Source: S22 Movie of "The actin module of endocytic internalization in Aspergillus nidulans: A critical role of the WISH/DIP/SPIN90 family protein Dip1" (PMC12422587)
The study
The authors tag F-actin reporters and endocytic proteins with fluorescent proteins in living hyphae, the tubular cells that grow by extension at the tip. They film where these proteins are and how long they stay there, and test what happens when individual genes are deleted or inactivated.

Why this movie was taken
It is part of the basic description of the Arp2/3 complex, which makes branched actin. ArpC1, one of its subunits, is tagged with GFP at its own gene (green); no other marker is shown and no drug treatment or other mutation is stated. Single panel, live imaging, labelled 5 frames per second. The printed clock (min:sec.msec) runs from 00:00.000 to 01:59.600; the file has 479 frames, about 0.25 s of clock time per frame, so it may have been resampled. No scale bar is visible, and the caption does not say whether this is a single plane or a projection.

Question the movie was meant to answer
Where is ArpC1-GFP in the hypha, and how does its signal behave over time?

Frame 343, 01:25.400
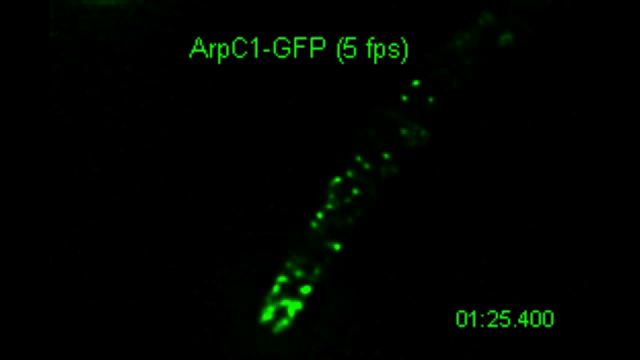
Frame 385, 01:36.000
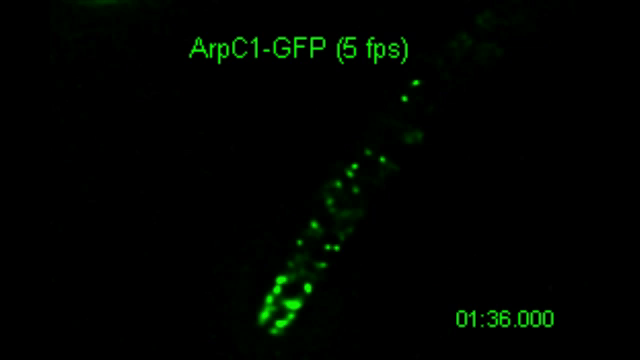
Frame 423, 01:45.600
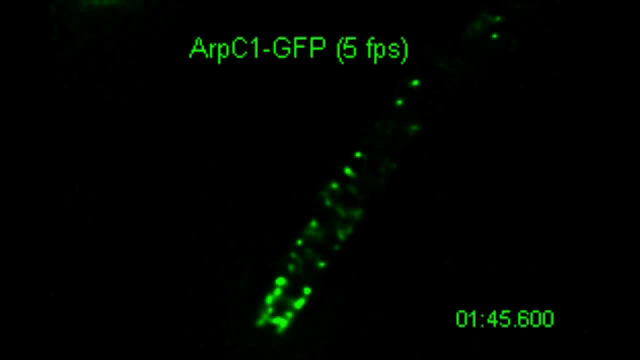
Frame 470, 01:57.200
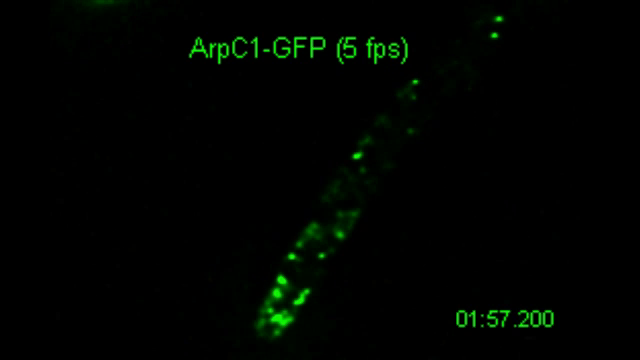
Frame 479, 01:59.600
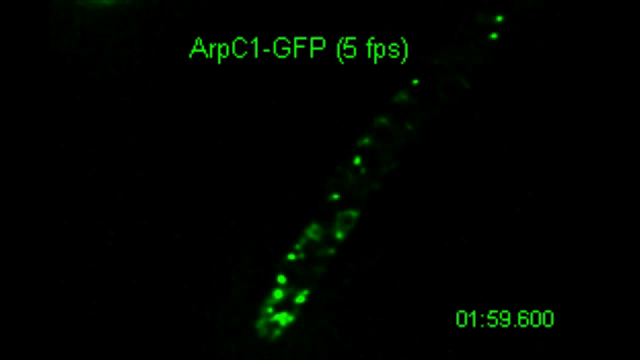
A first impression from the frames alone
A bright ArpC1 spot runs away from the tip at a speed that looks motor-like. Seen (notes and sheets around 105.6, 109.2 and 112.6 s): a bright flank spot leaves its place, covers nearly one hyphal width rearward in just over a second, passes a neighbour and stops behind it. Established: early endosomes in this fungus travel along microtubules at micron-per-second speeds, and endocytic vesicles normally lose their actin soon after scission. Inference: if the hypha is a few microns wide, the run is fast enough for microtubule transport while Arp2/3 is still attached. This could be premature capture by a motor, hitchhiking, or Arp2/3 on an endosome. Actin-based movement or a slide along the cortex remains possible, and there is no scale bar.

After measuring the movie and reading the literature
An actin patch dashes backward past a neighbour
One spot of the actin-branching complex in a fungal hypha dashes rearward past a stationary neighbour in about 1.4 seconds; it looks like an extreme example of the back-and-forth movement the authors already describe, and the movie cannot show what drives it.

What drives the run could not be tested: there is no membrane, endosome or microtubule marker and no fast drug series, and no second ArpC1-GFP movie at this rate was available to me.

Endocytic patches in Aspergillus hyphae gather branched actin at the cortex, sit still, then move and vanish. One ArpC1-GFP spot in S22 was said to make a motor-like run away from the tip.

The run is seen, once, in one hypha. From 108.2 to 109.6 s the spot moves 28.4 px almost straight through intermediate positions and past a neighbour that keeps its place. That is 0.63 hyphal width, not nearly one; an assumed 2-3 um hypha gives 0.9-1.35 um/s. The spots merge in one frame, so an identity swap is unlikely but not excluded. Duplicates and splices were not found.

Context makes it less special. The bright object jitters before the run and wanders after it. Among 107-108 tracks one other run is nearly as large, 25.9 px, and it goes toward the tip. Wild-type Lifeact movies S5 and S17 show two-way excursions. fimA patches move less: 90th percentile 0.14 against 0.33 hyphal width.

Several results cut against a simple reading. The run is three times the 99th percentile of late displacements. Neither measured wild-type movie reached it (0.41 and 0.49 width). Tracks over 0.4 width were 5 of 122 in wild-type S17 and 0 of 66 in fimA, too few to decide. Automatic timing put the fastest movement early in S22 and S5 tracks (0.26, 0.31) and late only in wild-type S17 (0.66), so "late" rests on kymographs. The start point held two merged objects, so the runner's age is unknown.

The source paper states that patches undergo short two-way movements before disappearing and plots this for Lifeact in Fig 3 and for ArpC1-GFP in Fig 10D-E. What is left is the size and speed of one run. S2 Fig, S3 Fig and Fig 7 were not opened. In yeasts, irregular motion with actin attached is known (PMC6908435), and so is vesicle movement with cables (PMC4775215). A. nidulans cables and actin worms are slower than my estimate.

Best reading: an outlying excursion of the known motile phase (about 70%). Motor or endosome capture is possible and untested. The deciding experiment is ArpC1-GFP with an early-endosome marker at 10 fps or faster, with and without benomyl.

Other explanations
Drivers, if it is a motile patch (shares conditional on that):
1. Microtubule motor or hitchhiking on an early endosome (about 30%). For: about 1 um/s, straight; fast runs seen both ways (n = 1 rearward, 1 tipward). Bidirectional microtubule-based endosome motility is established in these fungi (PMC4148197). Against or untested: only 1.4 s long; no marker, no fast drug series.
2. Actin cable, sliding or myosin (about 40%). For: the source reports patches on cables. Against: my speed exceeds actin worms (about 0.4 um/s) and cable growth (0.58 um/s).
3. Diffusion, cytoplasmic stirring or an Arp2/3 push (about 30%). For: irregular post-scission motion in yeasts. Against: straightness 0.98.
Alternatives to the best reading (about 30% together):
4. Arp2/3 on a longer-lived structure such as an endosome, or two merged patches moving together (about 20%). For: two objects merged at the start, wide bright spot, persistence after the run, no clean 14 s lifecycle.
5. Identity swap or relay with the neighbour (about 8%). For: one merged frame; runner about 10% dimmer and wider afterwards, neighbour slightly brighter. Against: neighbour position unchanged; intermediate positions on both sides.
6. Resampling, drift or splice (under 3%): no duplicates, the neighbour stays still.

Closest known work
Nearest: PMC12422587 (source, opened in passages and three figures): same organism, same ArpC1-GFP, same two-way motility. Left as new: only the size, straightness and estimated speed of one run.
PMC6908435 (opened in passages): in two yeasts patches switch to irregular movement after inferred scission with actin markers still attached; described as diffusive, not a straight run.
PMC4775215 (opened in passages): budding-yeast endocytic vesicles move with actin cables after internalisation, citing Huckaba 2004 (PMC2172478, not available); endosomes there move at 125-156 nm/s.
PMC4860496 (opened in passages): A. nidulans actin cables grow at 0.58 um/s; no patch runs in those passages.
PMC4148197 (opened in passages): review of microtubule-based early endosomes in hyphae; no Arp2/3-bearing cargo in those passages.
PMC3365027 (term search only, no match): Neurospora coronin patches.

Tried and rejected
Fade-and-appear: rejected by intermediate positions. Splice or duplicates: none. Fast runs only rearward: rejected by the tipward run at 15 s. A similar-looking trace at 67-70 s was a slower, fainter spot along a row of patches. Automatic lifetimes (mean 24.6 s, n = 52) exceed the paper's 13.9 s; links can join neighbouring or successive patches, so this is not claimed, but it is a mismatch I did not resolve. S29 as a no-cable control: too slow. Close-ups of S5 and S17 chosen from kymographs gave no clean equivalent of the full run.

